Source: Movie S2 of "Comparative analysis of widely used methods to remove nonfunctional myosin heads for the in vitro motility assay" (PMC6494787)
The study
The authors use purified rabbit skeletal muscle proteins, not cells, to compare two ways of dealing with ATP-insensitive "dead" myosin heads: affinity purification (pelleting with actin and 1 mM MgATP by ultracentrifugation) and non-fluorescent blocking actin. They measure the motile fraction and sliding speed of actin filaments.

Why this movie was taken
It is the representative example of the affinity-purified condition, without blocking actin; a companion movie shows the assay before purification. Heavy meromyosin (HMM, a myosin fragment) is adsorbed to trimethylchlorosilane-coated glass and is not visible. Bright objects are rhodamine-phalloidin-labelled actin filaments, in assay solution with 1 mM MgATP and methylcellulose. Single-channel fluorescence, 28.1°C, 4.98 frames per second, 100 frames (about 20 s if this is the recording rate). Field 133.3 x 133.3 µm (about 0.26 µm per pixel); no printed clock or scale bar.

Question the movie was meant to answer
After affinity purification of the HMM, what fraction of filaments move, how fast, and how steadily?

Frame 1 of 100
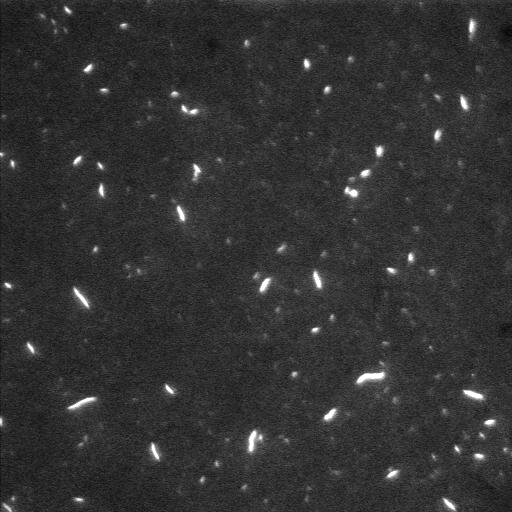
Actin filaments lie on a lawn of unseen HMM, the two-headed, motor-bearing fragment of rabbit skeletal myosin, stripped of most of its tail and adsorbed to the glass. In this well-studied assay, each working head binds actin, releases phosphate and ADP through its power stroke, then lets go when a new ATP binds. Many heads doing this out of step push a filament along its axis, pointed end leading. A dead head cannot be released by ATP, so it tethers the filament and makes its neighbours pull against a drag. These HMM molecules were purified by pelleting such heads with actin in MgATP, and the movie tests how freely the remaining population moves filaments.

Rhodamine-phalloidin both labels and stabilises the actin, which appears here as several dozen well-separated filaments, mostly about 2-5 µm long with a few near 7 µm, plus faint specks that are probably short fragments or filaments out of focus. Most are sharp and fairly straight, in mixed orientations, so they are held close to the surface, by heads and probably helped by methylcellulose, which limits sideways diffusion. A gently bent long filament could be following a curved path or be pinned; one frame cannot separate gliding from tethering.

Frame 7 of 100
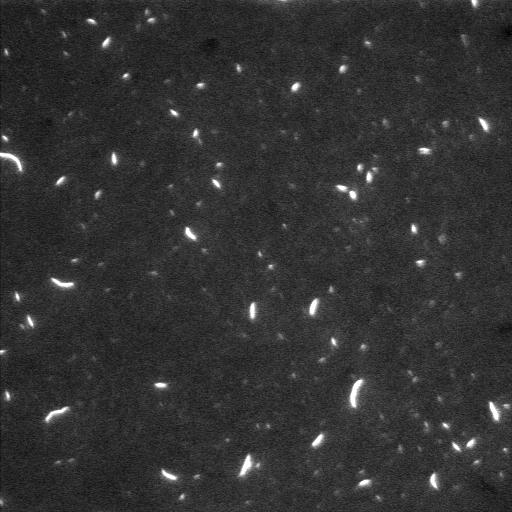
The HMM lawn is driving nearly every clear filament along its own axis. The roughly 7 µm bent filament settles the earlier doubt: its leading end turns and advances while its rear follows through the bend, so many heads are releasing and rebinding along its length. Neighbouring filaments head different ways, each probably set by its own actin polarity, which argues against flow or stage drift.

Well-resolved filaments advance about 6–8 µm over these six intervals, or about 5–6 µm/s if frames are 0.2 s apart. Their steps are fairly even, without obvious stop-and-go, as expected if few heads hold on in ATP. New directions probably arise when the free leading tip fluctuates before the next head captures it, and the body then follows.

One short filament in the small cluster barely moves while others pass close by, possibly held by a residual dead head, so purification may not be complete.

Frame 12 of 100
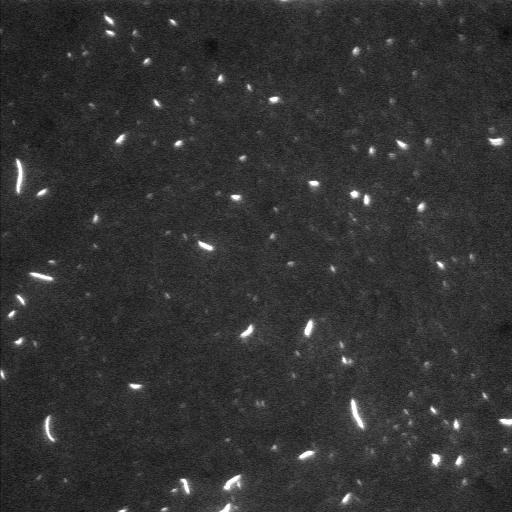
The working heads are still outpacing any drag: well-resolved filaments advance about 5–6.5 µm over this roughly one-second interval, short and long alike. A close pair of very faint specks, probably short fragments, keeps that pace too. That is expected once enough heads engage even a short filament. The saturated speed is usually credited to how quickly each head lets go of actin after its stroke, although one study assigns about 40% of the control to attachment [PMC8560993].

Near the lower edge, a filament's leading end has almost stopped while its rear comes on at the usual pace, so the body is shortening. A hairpin turn or a held tip could both do this. The hook at its rear is not part of it but a dim, short filament slipping out from under it. Two filaments near the top pass close together and both continue.

The short filament in the cluster stays at its spot but changes orientation, as if pivoting, which strengthens the case for a tether, perhaps a single dead head. About fifteen faint specks also hold position; they could be held fragments or non-actin debris, so the motile fraction depends on whether they are counted.

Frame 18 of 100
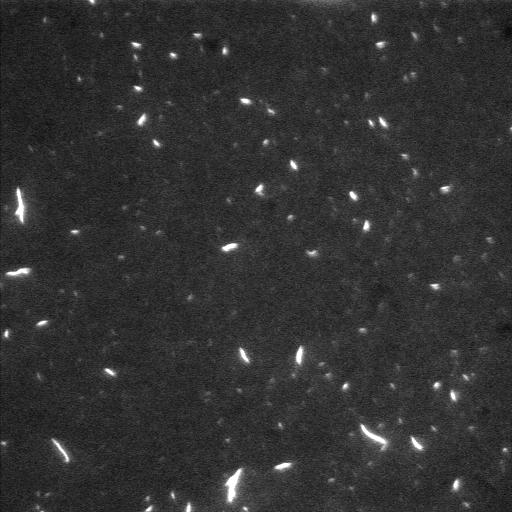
The affinity-purified heads keep sliding steady, and now the filaments' independence stands out. Most clear filaments advance about 6–8 µm over these six intervals, roughly 5–6.5 µm/s if frames are 0.2 s apart, with no slowing. Near the top, two close neighbours separate in different directions, as expected if each filament's polarity sets its course on heads that can swivel on the glass.

The filament shortening near the lower edge is compact for about two frames, then draws out again heading back nearly the way it came. Its tip therefore made a hairpin turn that the body followed, and a brief compact shape need not mean a tether. It now overlaps a long filament gliding up from below, and the two travel together.

A short filament also runs into the long one by the left edge. Their outlines merge, but the long filament keeps advancing about 7 µm. Other heads along each filament probably keep pulling while the crossing point is lifted or shares few heads.

The tethered filament in the cluster still stays within about 0.5 µm, tilting slightly, while its neighbour glides about 7 µm away. No temporary release is visible, which favours an ATP-insensitive head or another fixed attachment.

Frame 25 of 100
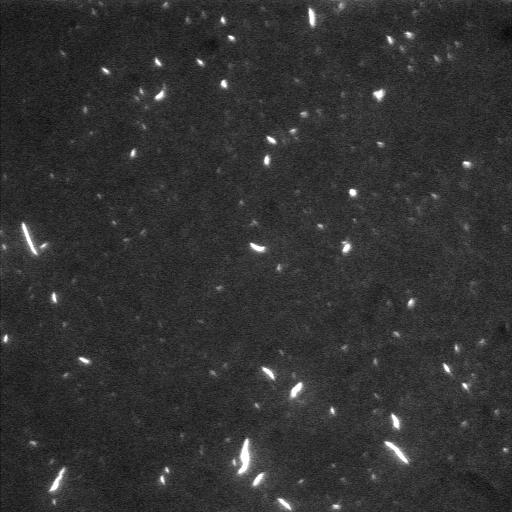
The purified heads are still driving actin at an unchanged pace: clear filaments advance about 7–9 µm over these seven intervals, or roughly 5–6.5 µm/s if frames are 0.2 s apart. The long filament at lower right moves about its own length, while a shorter neighbour slides past it in the opposite direction a few micrometres away. Actin polarity, rather than head orientation on the glass, therefore most likely sets direction.

A second hold begins in view. A short, bright filament that had been gliding down along the left edge at close to the common pace stops abruptly by about frame 19 and stays there. Something on the glass, perhaps a slow-releasing head, caught a filament that other heads were moving normally.

Steering costs little speed. The long filament at lower left bends sharply at its leading end and its body follows, and two mid-length filaments near the centre each turn without stopping. Encounters remain harmless: the short filament that merged with the long one at the left edge slides away, and two short filaments at right cross and part.

The first tethered filament stays within about 1 µm, now nearly round in outline, perhaps from pivoting or a raised free end.

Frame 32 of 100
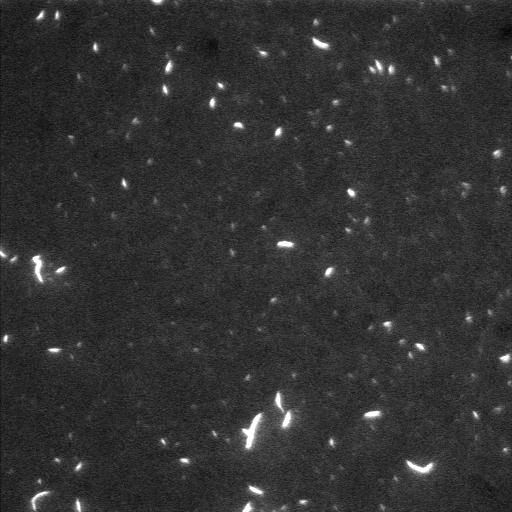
The purified HMM still drives actin at a steady pace: clear filaments advance about 7–8.5 µm over these seven intervals, or roughly 5–6 µm/s if frames are 0.2 s apart. At upper left, two short filaments meet nearly head-on, overlap briefly and continue in opposite directions, so heads on the same patch of glass can serve opposite polarities.

The long filament near the left edge turns wavy as a short filament appears to cross it, and its rear gains slightly on its front. A brief drag at the front, with heads behind still pushing, could buckle it, although overlap may exaggerate the kink. It is not arrested. At lower right, the long filament's leading end turns into a U while its rear keeps pace, so this bend looks like ordinary tip steering.

The tethered filament looks elongated again at the same spot, favouring pivoting over shortening. The filament arrested at the left edge also stays in place throughout, now for more than two seconds, so the held minority is not just one filament.

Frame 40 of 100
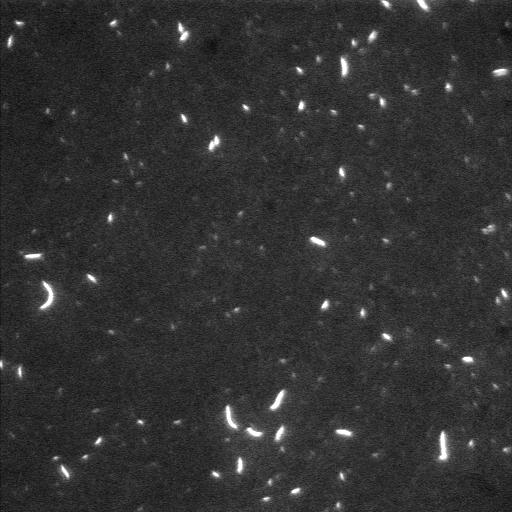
The purified heads now drive even the filament that had seemed stuck. The short filament above the faint specks, right of centre, stays put through roughly half the interval, then glides about 5–6 µm along its axis at close to the common speed, ending a hold of about 7 s. As it leaves, a faint speck remains at the tether site and does not move. A short piece may have broken off and stayed on the holding head, or a separate fragment may have lain beneath. Motor forces do break actin in this assay [PMC7948409], so a lasting head could still be there; otherwise a rigor-like head let go, or its neighbours tore another attachment free.

The filament arrested at the left edge also comes free, after about 3 s, and slides away down the edge. A faint speck near the lower right edge still holds position.

Elsewhere, filaments cover about 8–9 µm over eight intervals, again 5–6 µm/s. The wavy long filament straightens and curves onward, consistent with brief, relieved drag. The apparent branch near the bottom separates into two crossing filaments. With two others they briefly outline a ring, then disperse, each still following its own polarity.

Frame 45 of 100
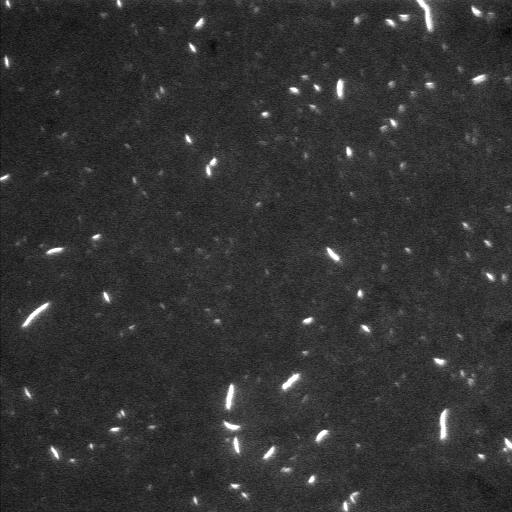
The purified HMM is now moving every clear filament I can follow, including the one right of centre that had been tethered; it does not re-arrest. The faint speck it left at the tether site has not moved, so whatever held it may still be gripping a short piece of actin. Most filaments cover about 5–6 µm over these five intervals, again 5–6 µm/s at 0.2 s per frame, and one short filament reaches about 7 µm.

A filament entering over the top edge already shows about 8 µm, with its rear still out of view, yet its tip advances about 5 µm, close to the pace of filaments a fraction as long. That is expected if even short filaments engage enough heads to reach the saturated speed; it does not by itself show which step of the head's cycle limits that speed. The arc-shaped filament at left straightens as its rear follows the tip out of the turn.

At upper left, two filaments cross and separate. Lower down, two run side by side at matched speed, probably through chance alignment of polarity, though a link is possible.

Several other faint specks do not move, while brighter actin keeps gliding, so they are perhaps non-actin debris or firmly held fragments.

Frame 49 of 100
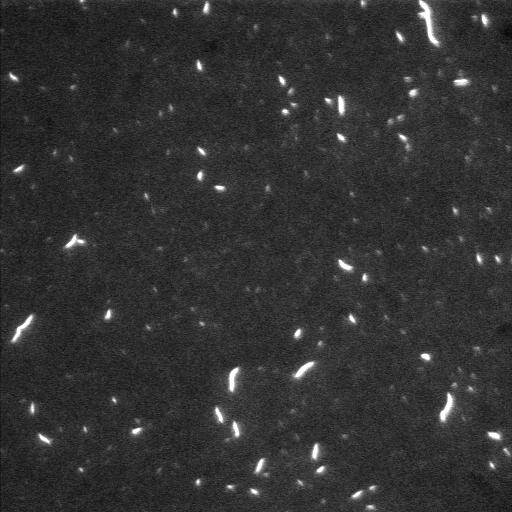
The purified HMM keeps every clear filament I can follow gliding, about 4–5 µm over these four intervals, still roughly 5–6 µm/s at 0.2 s per frame. The close pair at upper left crosses and parts with no lasting hold. Farther down on that side, a short filament and a longer one meet almost end to end. The longer one's tip deflects as they overlap, giving a temporary Y, yet neither has stopped.

The long filament at lower left becomes S-shaped, and its rear gains slightly on its front. A briefly slow-releasing head near the front could compress it as heads behind keep pushing, but successive turns by the tip would look similar. Either way, its tip still advances about 4.5 µm, so any drag is weak. The long filament at the top also keeps its pace as a short one runs against its side.

A few faint specks right of centre remain fixed, with their identity unresolved.

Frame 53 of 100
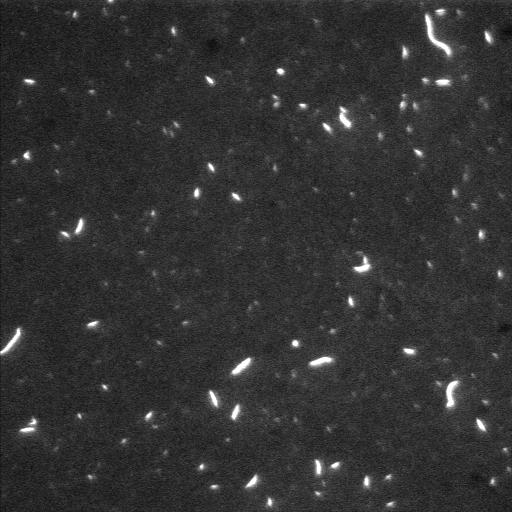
The purified HMM still drives most clear filaments about 4–5 µm over these four intervals, but two short ones now slow. One near the centre and one higher up cover only about 2.5 µm, most of it early, and each shrinks to a nearly round spot. With so few heads on a short filament, a single slow-releasing head could pin it and let it pivot or tip up; a tight hairpin turn would look much the same.

The Y at left resolves: the short filament passes through and both part, so the contact made no lasting link. Right of centre, a short filament likewise crosses a longer one's tip without stopping either.

The S-shaped filament at lower left straightens as it advances about 5 µm, so any drag was brief. The top filament's rear is now visible, making it about 12 µm long, yet its tip keeps nearly the common pace. Extra heads along a longer filament therefore add no speed, as expected when even the short ones engage enough.

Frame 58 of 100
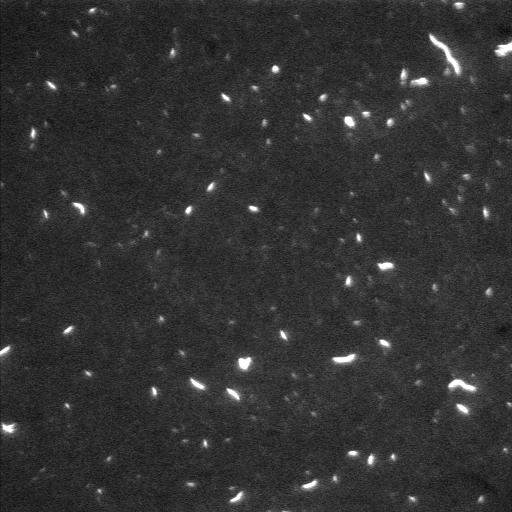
The purified HMM still slides most clear filaments about 5–6 µm over these five intervals, roughly 5–6 µm/s at 0.2 s per frame, but strong local holds now appear. Left of the lower centre, a mid-length filament's leading end barely advances while its rear keeps coming, so within two or three intervals the body folds into a compact heart shape and stays there. A slow-releasing or dead head near the front probably pins it while heads behind push and buckle it. A tight turn is less likely, since the tip should have emerged by now. A filament in the upper cluster rounds up similarly, while the short one beside it glides away.

Of the two slowed short filaments, the central one elongates and leaves at close to normal pace, but on a course more than 100° from the one it arrived on. Its slowdown therefore looks like a hairpin turn by the tip rather than a hold. The upper one stays round, creeping only about 1.5 µm, too long a delay for a simple hairpin of so short a filament. At lower right, the long filament's tip steers through an arch and its rear keeps pace, showing that bending alone need not stop motion.

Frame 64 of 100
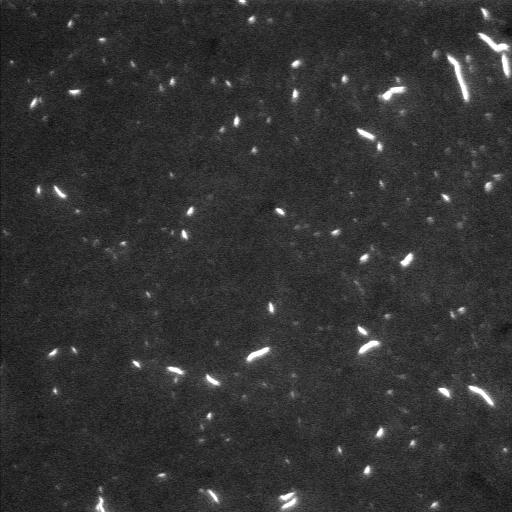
All three filaments that looked held have now broken free, so these holds were temporary. The heart-shaped filament begins to open two frames later. Its front draws out into a nearly straight body about 6–7 µm long while its rear is only just leaving the fold. It leaves on nearly the heading it had before folding and at its former length, which fits a pinned front, then release, with working heads taking up the slack; a tight turn should have redirected it. The rounded filament in the upper cluster also unfolds and glides off. The upper round one creeps for two frames, then elongates and leaves toward the right at up to the common pace; it had arrived from the other side, so a turn may have added to its delay.

At 1 mM MgATP, a normal rigor head should let go within milliseconds, so holds of several tenths of a second or longer suggest slow, damaged heads or weak attachments broken by neighbouring heads' pull, rather than permanent locks.

Elsewhere, clear filaments cover about 6–7.5 µm over six intervals, and the arched lower-right filament straightens as it advances. The faint speck near that edge remains fixed.

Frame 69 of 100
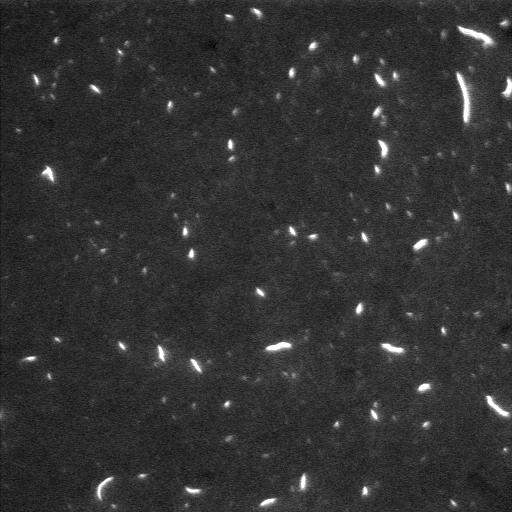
The purified heads return to uninterrupted sliding: I see no new hold, and clear filaments cover about 5–6.5 µm over these five intervals, still roughly 5–6.5 µm/s at 0.2 s per frame. What appears to be the former heart-shaped filament travels over 5 µm at about 7 µm long, so its release left no visible drag or shortening.

The overlapping pair at the bottom separates, one filament heading left and the other upward. They had lain nearly parallel while sliding past each other, so their polarities were opposite. The bright elongated object at upper right also resolves into separate short filaments leaving in different directions. They had come together as separate filaments a few frames earlier, so this undoes an overlap rather than a break. At left, a short and a longer filament converge and now overlap, with the outcome still open.

At lower left, the filament entering over the bottom edge goes from wavy to a smooth arc while advancing about 5 µm, as expected when the tip steers and the body follows. The faint speck near the lower right edge remains fixed.

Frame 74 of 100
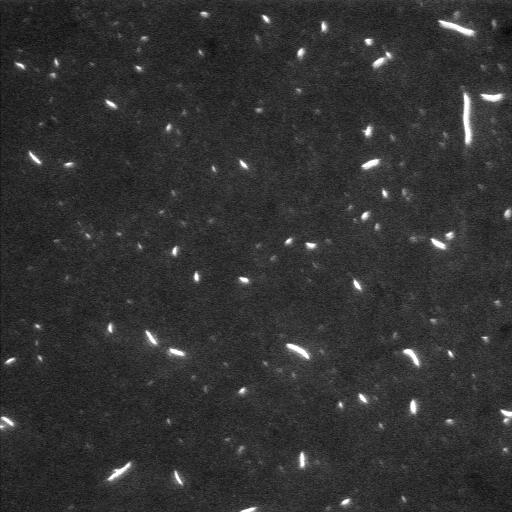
The purified HMM sustains another interval without a new visible hold: clear filaments cover about 5–6 µm, still roughly 5–6 µm/s at 0.2 s per frame. It also frees an old one. Right of centre, the faint speck left where the first tethered filament had been, fixed for about 6 s, moves off and covers about 3 µm, at roughly half the common pace. It is therefore probably a short actin fragment that heads can move, and the hold on it was not permanent either. Its slowness fits a piece so short that few heads engage at once, or lingering drag.

The open encounter at left resolves within three frames, as the longer filament heads up-left and the shorter leaves to the right, again with no lasting link. Near the centre, two short filaments meet, merge into one outline and come out having traded places, each about 6 µm along. Skeletal heads spend only a small part of each cycle bound, so keeping this pace through a crossing suggests the lawn supplies enough working heads even for short filaments, with methylcellulose probably keeping them near the surface.

Right of the upper centre, a short filament turns roughly a right angle over about three frames and glides on. The arc at lower left straightens and keeps advancing while a short filament runs onto it; that overlap is unresolved. The lower-right speck stays fixed.

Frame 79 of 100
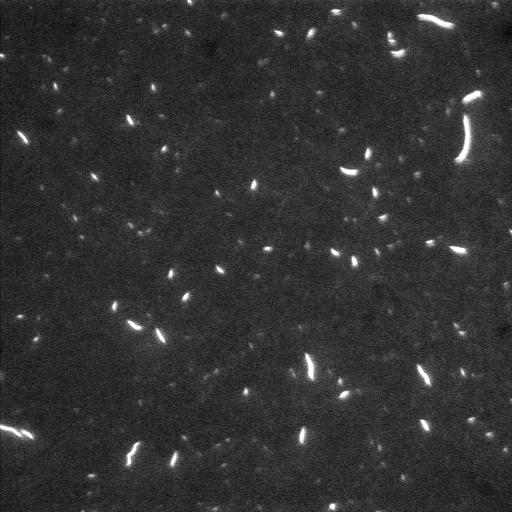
The purified HMM keeps the lawn free of visible holds: clear filaments cover about 5–6.5 µm over these five intervals, still roughly 5–6.5 µm/s at 0.2 s per frame. Contacts again end without lasting links. At lower left, the overlap left open last time resolves within two frames, as the short filament slides off to the left and the longer one climbs away. The longer one then becomes zigzag and its rear gains slightly on its tip, so a weak drag on its front may be letting heads behind compress it, though successive tip turns could look similar. The tip still advances about 5.5 µm.

On the right, a bright filament and a dimmer one pass in opposite directions, each at the common pace. At lower right, a short filament curves left while a fainter fragment glides upward past it, so fragments this small can still engage enough heads to keep moving. The speck near that edge stays fixed, in contrast with these motile fragments.

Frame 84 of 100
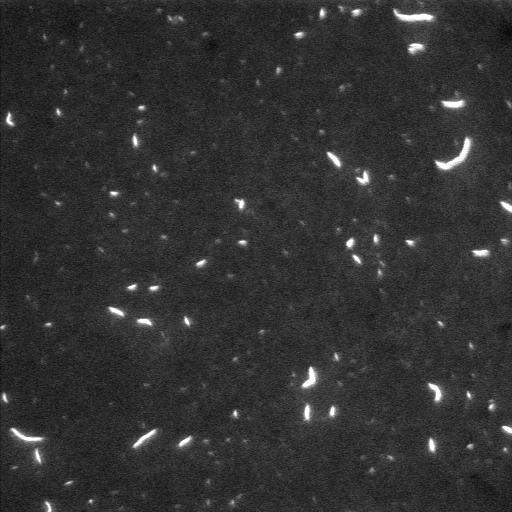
The purified HMM keeps most clear filaments sliding about 5–6 µm over these five intervals, but one new hold seems to start. Below the centre, a filament about 6–7 µm long stalls at its front, and its rear closes in for about three frames at roughly 1 µm each, then drops to about 0.3–0.4 µm. Its body folds into an L. A slow-releasing head near the front, opposed by heads pushing from behind, fits that sequence. The short leg now emerging leaves a sharp turn possible.

By contrast, the roughly 12 µm filament at right steers into a J with both ends keeping the common pace. The zigzag filament at lower left straightens without slowing, so any compression was brief.

The bottom-left filament separates into a long arc and a short piece heading downward; their offset outlines earlier favour overlap, though breakage remains possible. Right of centre, two short filaments merge and part again. The lower-right speck remains fixed.

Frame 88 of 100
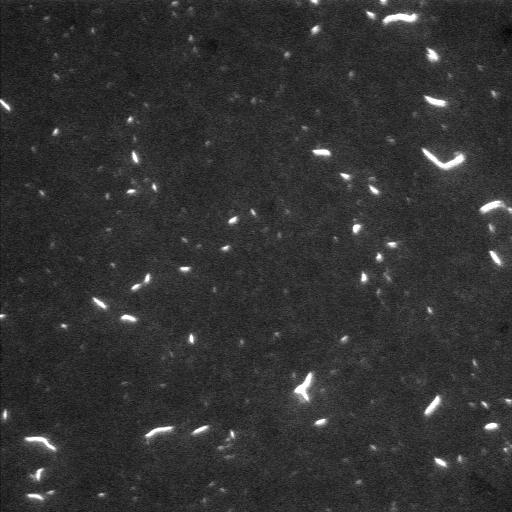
The purified heads still slide most clear filaments about 4–5 µm over these four intervals, roughly 5–6 µm/s at 0.2 s per frame, but the hold below the centre persists. That filament opens from its L into a nearly straight body, yet its ends creep only about 1.5–2.5 µm. A simple sharp turn should have regained normal pace by now, so a slow-releasing head or other attachment probably still resists. Straightening suggests the resistance has moved rearward, letting heads nearer the front pull the body taut. A short filament slides about 5 µm up onto its lower end, making a Y that is more likely overlap than branching, with the outcome open.

Elsewhere, two short filaments left of centre meet and trade places without arrest. The J-shaped filament becomes a V as its tip advances about 5 µm and its rear follows, so that sharp bend adds little drag. The lower-right speck stays fixed.

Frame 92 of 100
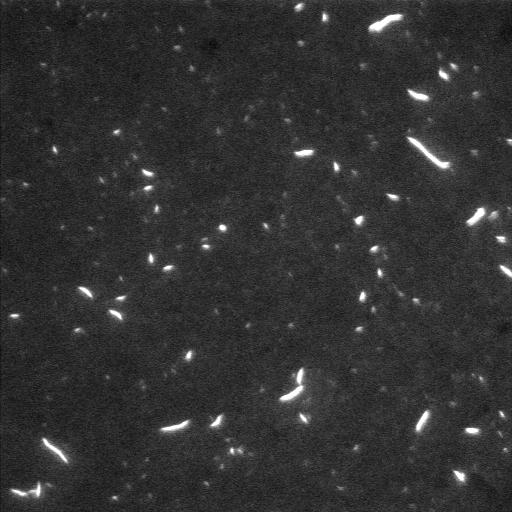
The purified heads have now pulled the filament held below the centre free. It leaves down-left at roughly 1 µm per frame, about 4 µm in all, with both ends moving together and its length kept near 6–7 µm, so the hold was another temporary one. The short filament in the Y crosses it and emerges upward at close to the common pace, confirming overlap rather than branching. Its arrival coincides with the release, but one coincidence cannot show that it helped.

A short, nearly round filament right of centre creeps only about 2 µm, roughly half pace, while neighbours cover 4–5 µm. That steady creep looks more like drag from a slow-releasing head or a tight turn than a complete lock.

The 12 µm V-shaped filament pulls nearly straight as its rear follows the bend, both ends advancing about 5 µm. At upper right, one ragged outline splits into two short filaments, more likely separating than breaking. The lower-right speck stays fixed.

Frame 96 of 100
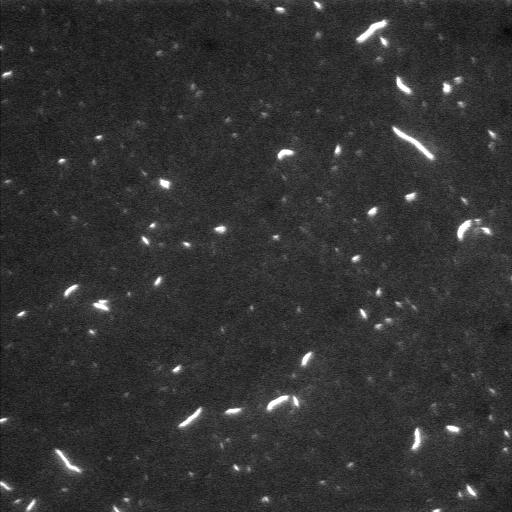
The purified HMM still slides most clear filaments about 4–5 µm over these four intervals, roughly 5–6 µm/s at 0.2 s per frame. The filament freed below the centre keeps that pace and its 6–7 µm length, so its release was complete. The creeping short filament right of centre has also recovered, covering about 4 µm, which favours a brief drag or turn over a lasting tether.

A new hold stands out just left of the centre: a short filament that had been gliding down is now nearly round and stays within about 1 µm, while a neighbour glides about 5 µm. Its apparent faint tail is a separate dim fragment that slides in from the lower left and runs onto it. A slow-releasing head could pin the bright filament, though a hairpin turn is possible.

At upper right, two short filaments emerge from the outlines of longer ones, all still gliding, so overlap is likelier than breakage. At upper left, two short filaments travelling the same way converge and merge, outcome open. The lower-right speck stays fixed.

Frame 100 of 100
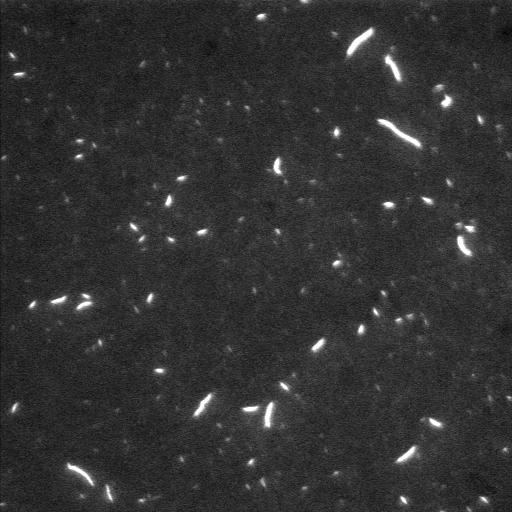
The purified HMM ends the movie as it began, sliding nearly every clear filament about 4–5 µm over these four intervals, roughly 5–6 µm/s at 0.2 s per frame. The round filament held left of centre for about a second now elongates and glides left about 5 µm, so this hold too was reversible. The dim fragment that ran onto it passes through and leaves up-right, nearly the opposite way. The merged pair at upper left also separates, one turning down and the other up-right, without arrest.

The 12 µm filament and its short neighbours keep the same pace. A compact outline at upper right and a fresh head-on overlap nearby remain unresolved; the lower-right speck stays fixed.

Steady speed to the end argues against ATP depletion or growing drag. The purified lawn thus moves most filaments, with a few reversible holds, probably from residual slow-releasing heads.

